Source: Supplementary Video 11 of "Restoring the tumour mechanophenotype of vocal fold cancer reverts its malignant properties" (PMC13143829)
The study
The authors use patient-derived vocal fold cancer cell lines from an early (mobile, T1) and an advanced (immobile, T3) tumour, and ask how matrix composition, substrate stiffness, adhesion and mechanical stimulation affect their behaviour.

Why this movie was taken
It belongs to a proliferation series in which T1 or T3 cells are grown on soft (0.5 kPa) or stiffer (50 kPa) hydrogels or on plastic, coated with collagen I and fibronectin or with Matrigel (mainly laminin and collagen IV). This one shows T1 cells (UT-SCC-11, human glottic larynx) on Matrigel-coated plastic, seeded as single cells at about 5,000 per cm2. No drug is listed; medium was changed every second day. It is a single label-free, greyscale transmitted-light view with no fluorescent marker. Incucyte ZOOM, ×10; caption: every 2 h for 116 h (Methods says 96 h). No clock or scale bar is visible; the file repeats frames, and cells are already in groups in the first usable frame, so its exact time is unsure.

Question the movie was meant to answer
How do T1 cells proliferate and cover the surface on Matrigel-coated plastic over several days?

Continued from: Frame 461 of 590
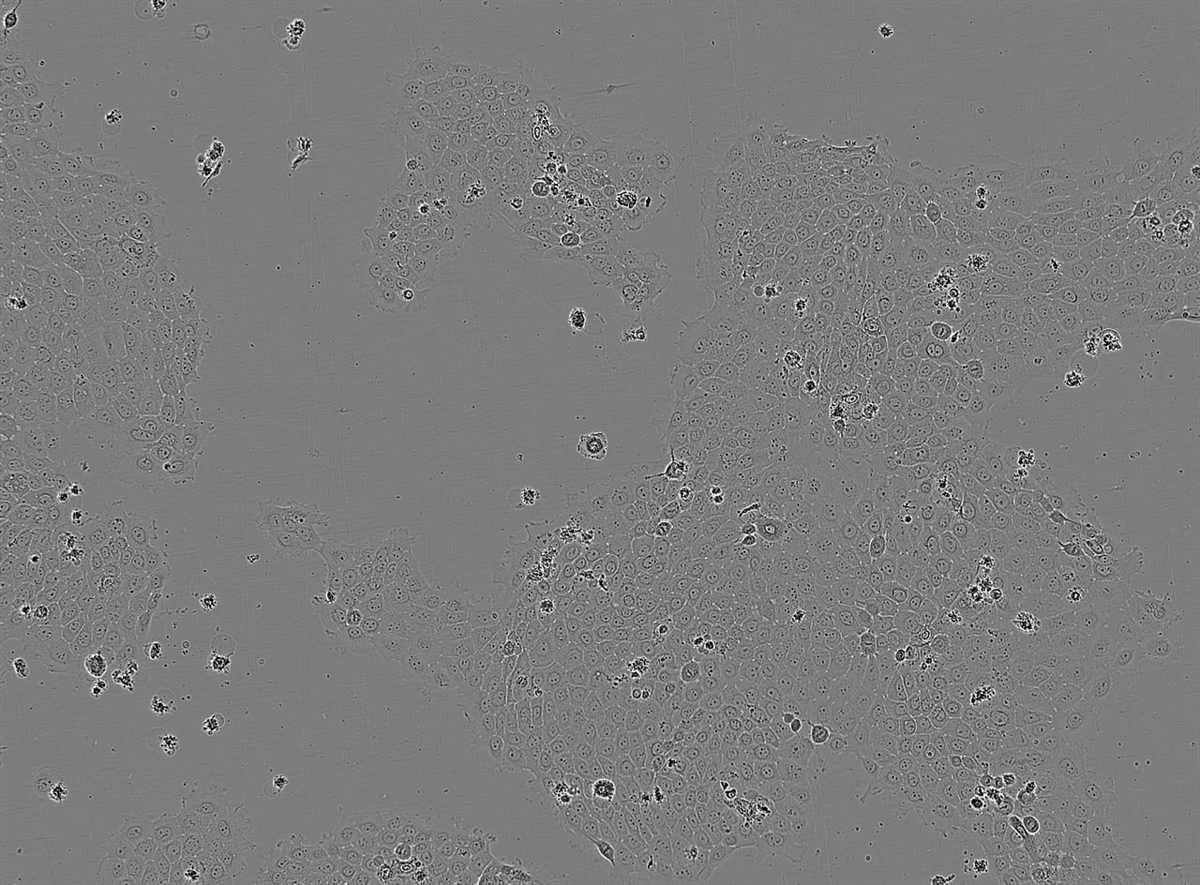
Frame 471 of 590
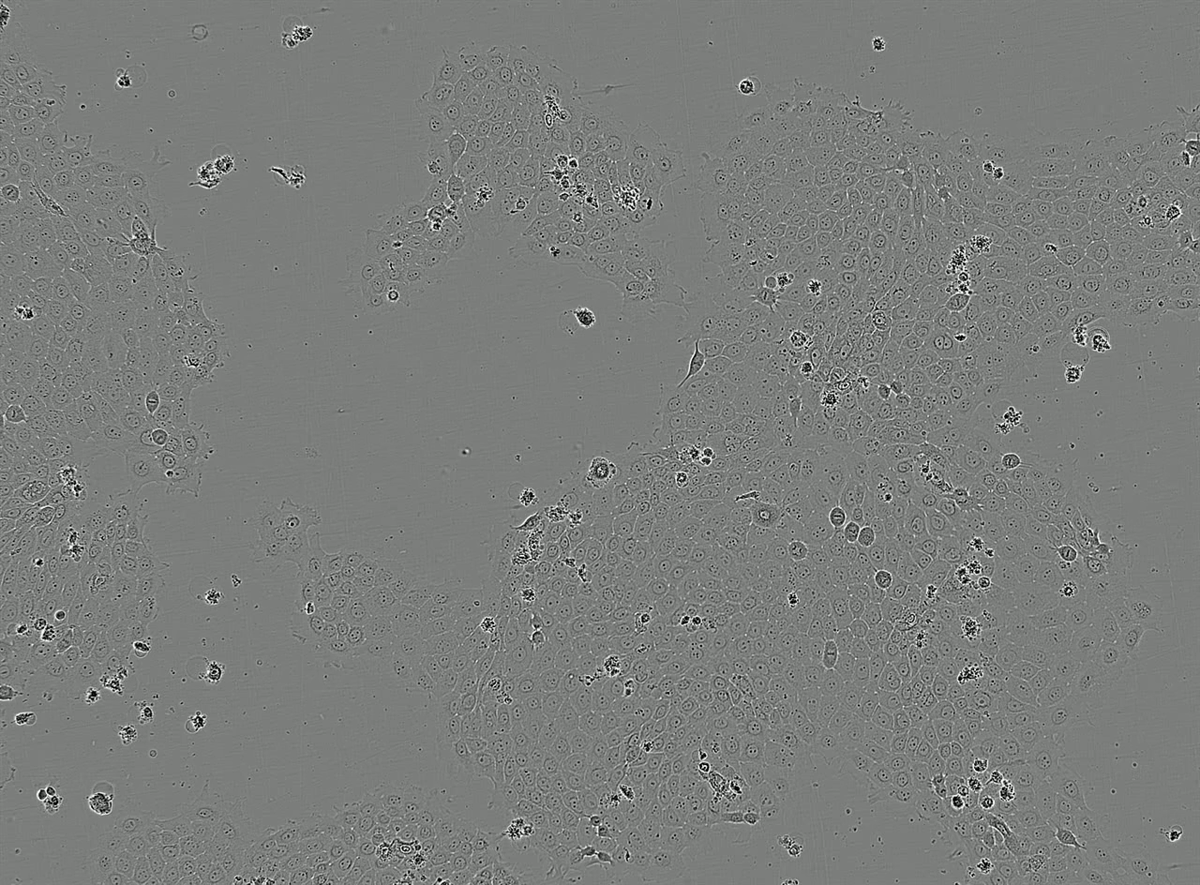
The epithelium is dividing actively where it has only recently closed, while its outer margins keep crawling. In and beside the former pocket, several smooth round cells now stand out. One holds a plate-like bar and two others sit touching, probably fresh daughters or a pair still separating. The small rounded pair seen there before is gone, with flat cells in its place and no obvious new debris, so those cells probably re-spread. Room to spread may favour cycling here, though such a small cluster could be chance.

At the margins, the right-hand sheet has pushed ruffled cells further up onto bare matrix. The upper-central colony's lower lobe now sends fine protrusions almost to that sheet, while its opposite flank has drawn in, so cells are partly being redistributed. The lower sheet has nearly met the bottom-edge island. A spindle-shaped cell with two long processes at the sheet's rim could be loosening or merely changing shape.

Most corpses on the sheets stayed put, supporting handling as the cause of the earlier scatter.

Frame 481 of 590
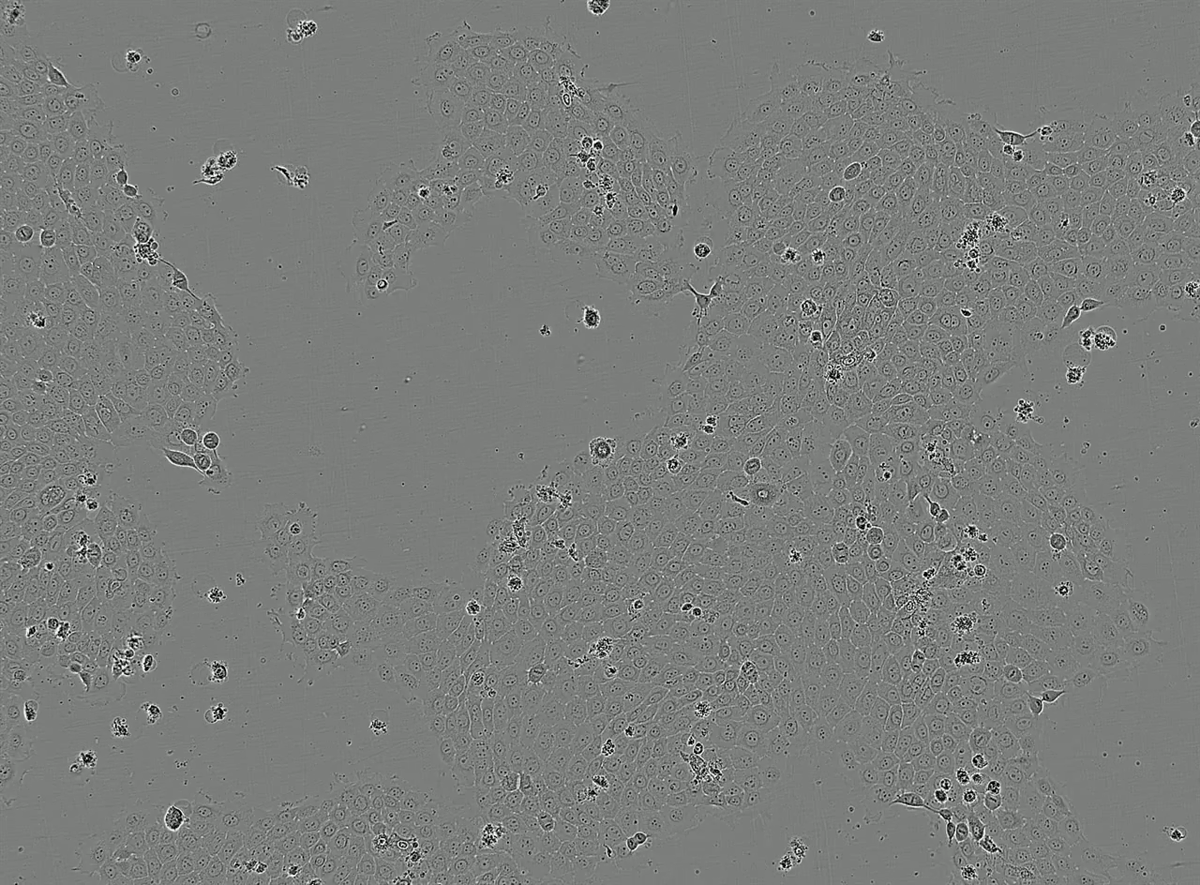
The cells that had rounded up in the former pocket have finished or left mitosis, and the epithelium has largely taken them back. The plate-bearing cell and the touching pair are gone. Flat polygonal cells with clear nuclei fill most of that ground, so successful division and re-spreading is the likelier outcome, though a small dark clump there leaves room for a loss. Another round cell with a probable plate has appeared nearby, so cycling continues without one synchronized burst.

The upper-central colony is now linked to the right-hand sheet, though only through a dark, branched cell spanning the gap. The spindle cell at the sheet's rim is gone from its place and may be this bridging cell. The lower sheet also appears to have joined the bottom-edge island.

More margin cells, especially on the left and right-hand sheets, are now narrow and spindle-shaped. Some lie in pairs, suggesting daughters re-spreading; others may be retracting or loosening. Their neighbours keep broad ruffled fronts, so collective advance continues.

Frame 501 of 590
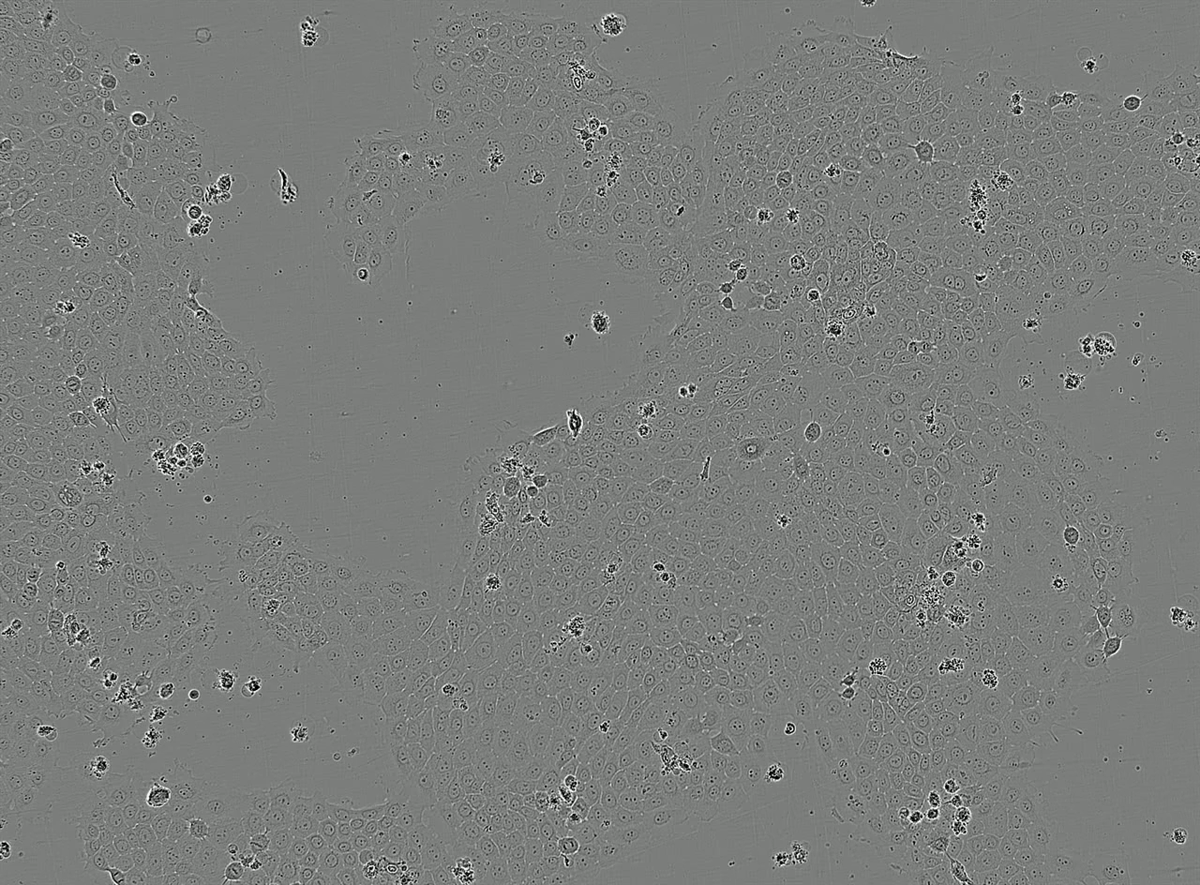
The epithelium is turning thin links into broad junctions. The upper-central colony and right-hand sheet, bridged by one branched cell before, now share a continuous front of flat polygonal cells, so the bridge was probably overtaken as both margins spread. The notch between the lower sheet and bottom-edge island has filled too. The left sheet has advanced several cell widths along its upper margin and nearly reaches the central-left cells, whose island joined the lower sheet earlier.

Most of the narrow, paired cells noted at the margins are gone, with flat cells in their place, which favours re-spreading after division over loosening. The rounded group at the left sheet's tip fared differently: blebbed bodies now lie there, so some of these cells probably died as neighbours advanced past.

Inside the lower sheet, round mitotic-looking cells have disappeared into flat epithelium while another stands out nearby. Cycling thus persists in the interior, although bare matrix now remains mainly as a few large bays.

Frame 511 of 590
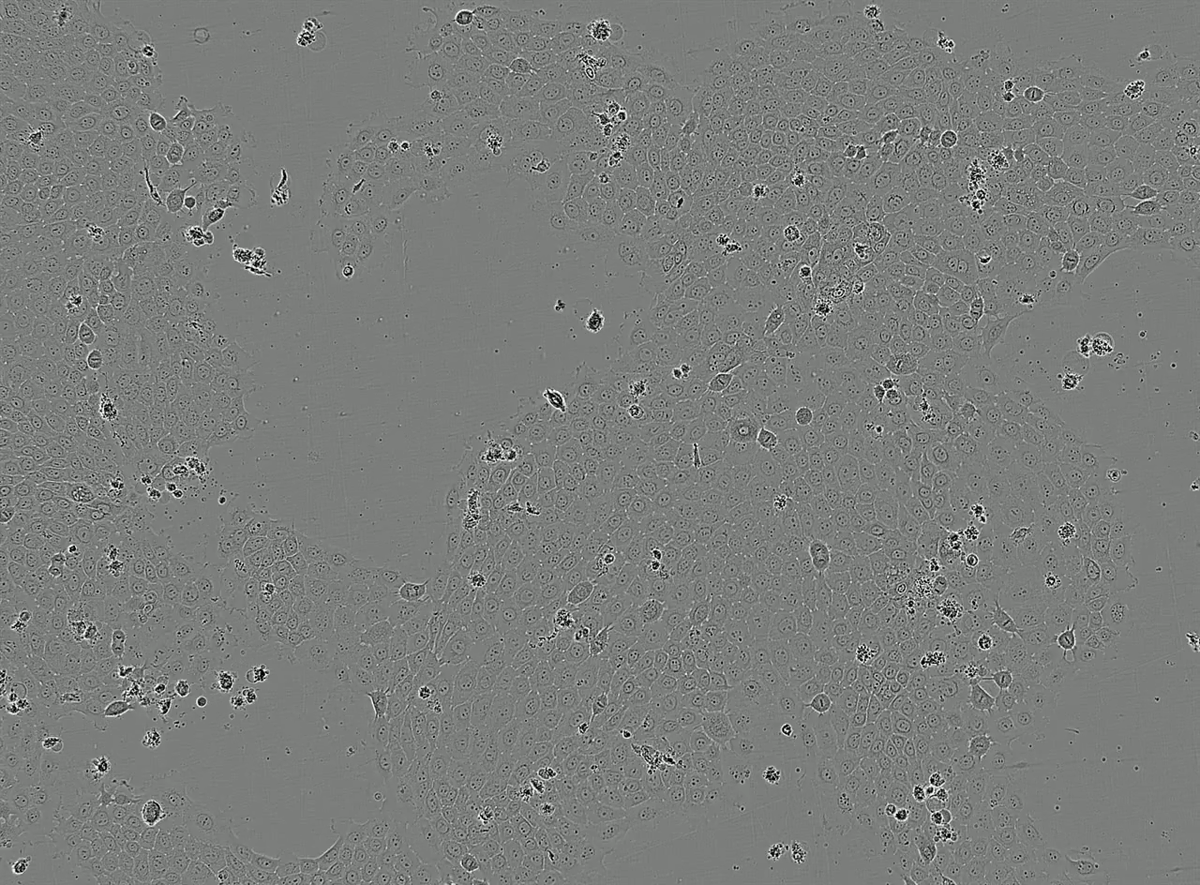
The joined epithelium is flowing collectively while its margins trade advances for retreats. Inside the right-hand sheet, recognisable cells and the corpses they carry have moved about one cell width toward the upper margin, while debris on bare matrix barely moved. Follower cells are therefore travelling too, probably pulled through junctions or pushed by dividing neighbours.

The left sheet's upper tip has advanced beyond its dead cells. By contrast, the bottom-edge island has drawn back, leaving a smooth, scalloped edge, and a similar taut arc now borders the right-hand bay. Actomyosin tension probably dominates protrusion along these concave rims, so coverage gains remain locally reversible.

Division persists far from free edges: several newly rounded or oval interior cells appear, some with plate-like bars. Of a cluster of small dark cells, two were apparently replaced by blebbed bodies, probably dying, while flat cells occupy most of the others' ground. A new trio of small rounded bodies could be an abnormal three-way division or another death.

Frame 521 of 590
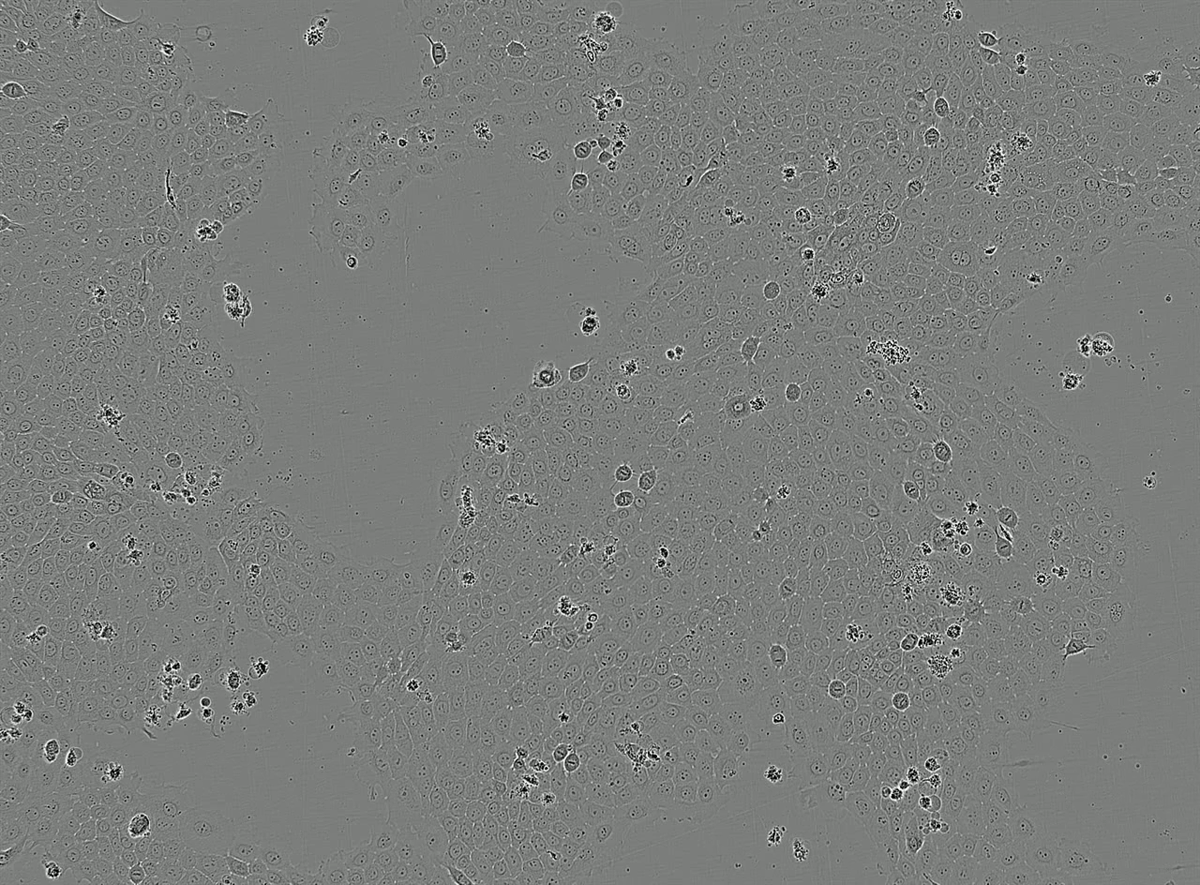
The interior of the joined epithelium keeps drifting and cycling, but not every mitosis ends well. In the right-hand sheet, recognisable cells have again moved about one cell width upward, while debris on bare matrix and along the lower margin hardly moved, so this is tissue flow and the sheet is probably stretching unevenly.

Most round and oval cells marked earlier, including the large one with separated dark bars, have given way to flat neighbours, consistent with daughters re-spreading. New round cells, several with plate-like bars, appear deep in the sheet, so crowding still hasn't stopped division. Yet a plate-bearing cell beside a large vacuole-like cell is replaced by a blebbed body, probably death in or just after mitosis. The suspicious trio is gone and a granular mass lies nearby, which favours death over a three-way division, though a neighbouring mitotic cell could be its source.

The left sheet gains ground: spindle cells near its upper margin are replaced by flat cells, and its rim creeps outward.

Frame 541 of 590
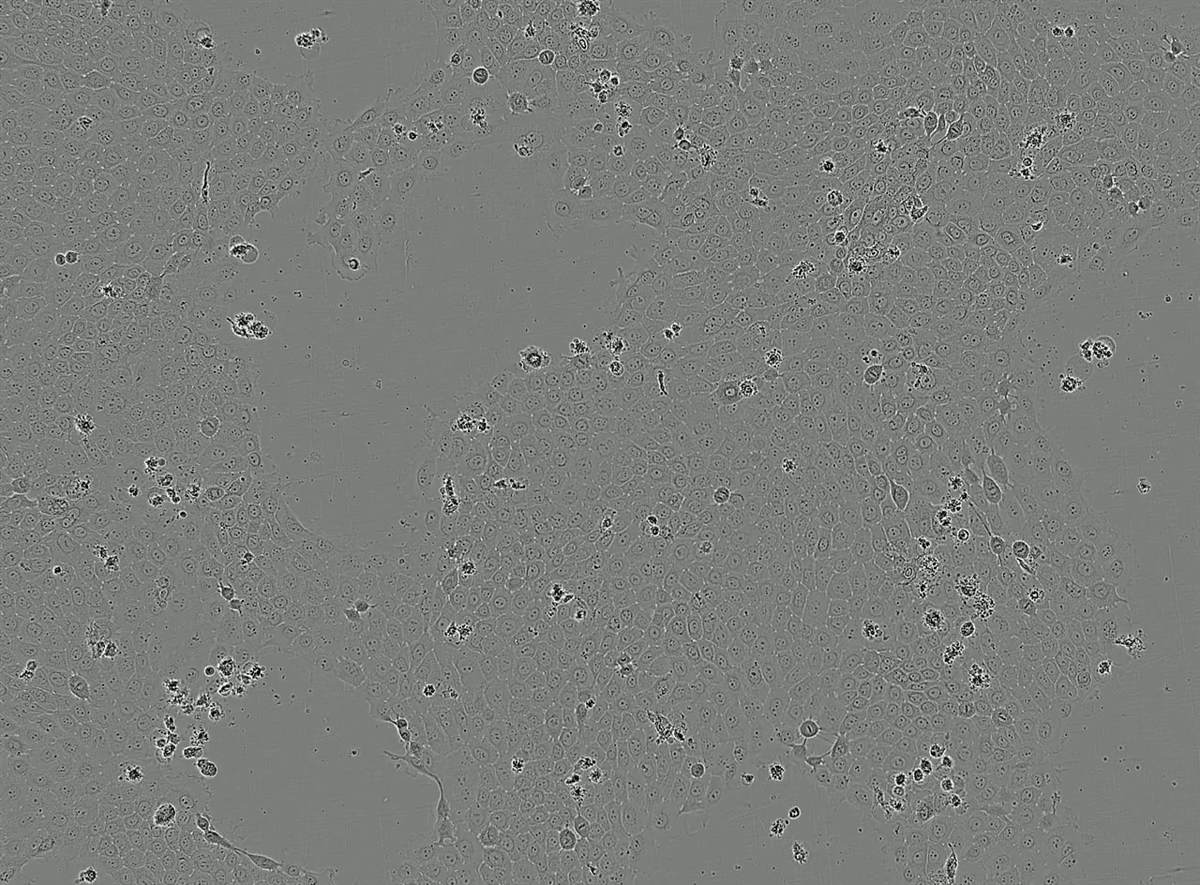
The epithelium narrows and nearly encloses one large gap but loses ground at another. The left sheet's upper tip has advanced and now appears to meet the upper-central colony, so the central bay of bare matrix, about a sixth smaller, is nearly or fully enclosed. A dark rod on that sheet moved more than one cell width in the same direction, while debris on open matrix shifted little, so followers flow with the front. In the right-hand sheet, upward flow slows and begins to swing toward the outer side, and the taut arc at the right-hand bay has also moved outward over matrix.

Around the lower-left bay, the rims have withdrawn, drawing some border cells into thin, dark cords. Here, cell contraction probably overcomes adhesion to the laminin-rich coat, and the bridge along the bottom edge may have parted.

In the interior, three grouped mitotic-looking cells and a later large, dark oval cell with two round neighbours gave way to mostly flat cells, favouring re-spreading. Fewer round cells now stand out, but one frame cannot show slower cycling, and plate-bearing cells persist.

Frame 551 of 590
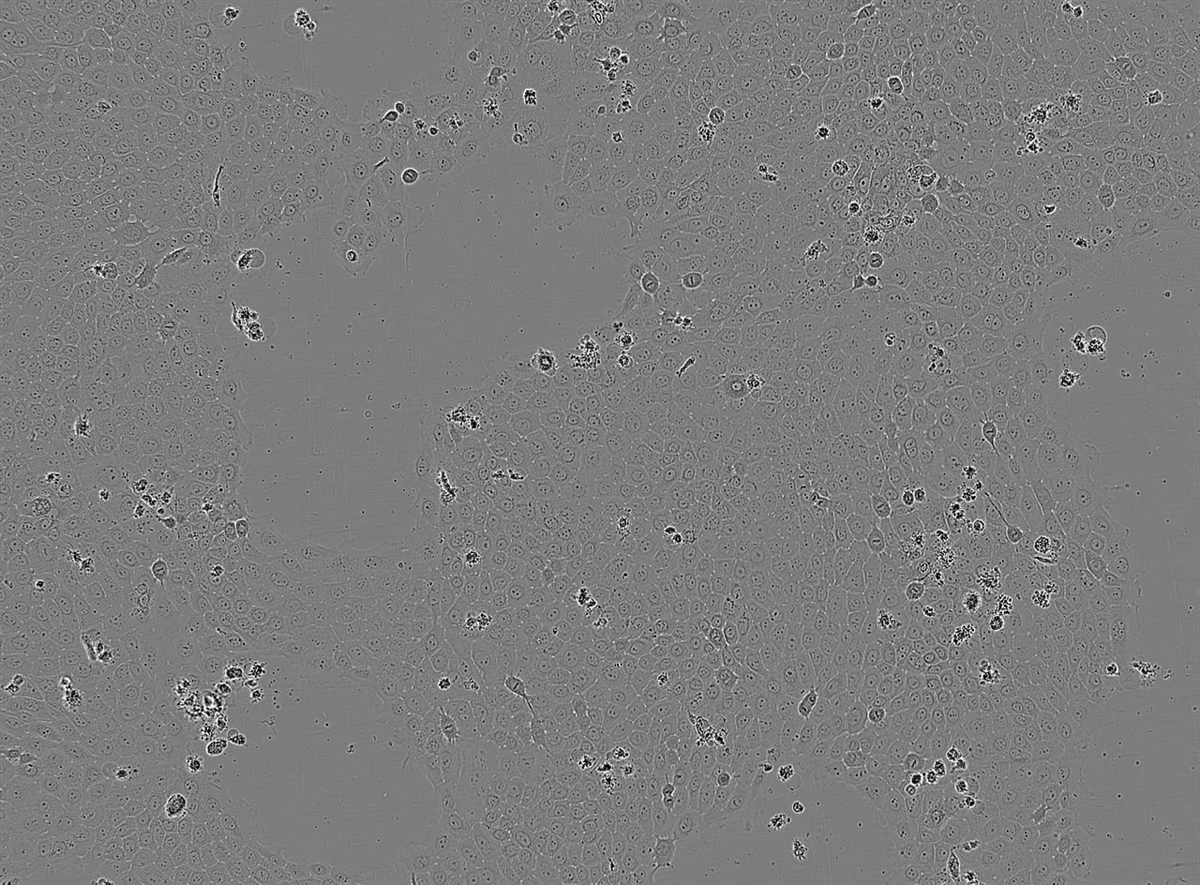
The epithelium relaxes around its lower-left bay while both large sheets turn away from the central bay. The dark cords along the lower-left bay's borders are gone and mostly flat cells form the rim, so those cells probably re-spread or were drawn back into the sheet. That bay shrinks only slightly, and no bridge crosses the bottom edge in view, supporting the suspected break.

Interior cells of the right-hand sheet now move outward by over half a cell width, and much of the left sheet moves the opposite way. The left sheet's long flank has drawn back slightly, so the central bay has stopped shrinking even though the bridge to the upper-central colony has thickened. Each sheet is probably being pulled toward its own outer side faster than its rear cells crawl inward.

Two pairs of dark, narrow cells near the lower-left bay now give way to flat epithelium, favouring re-spreading over loss. New plate-bearing cells appear in the left sheet and beside the central bay, so cycling persists. However, a plate-bearing oval cell farther into the left sheet is apparently replaced by a blebbed mass, suggesting another death in or just after mitosis.

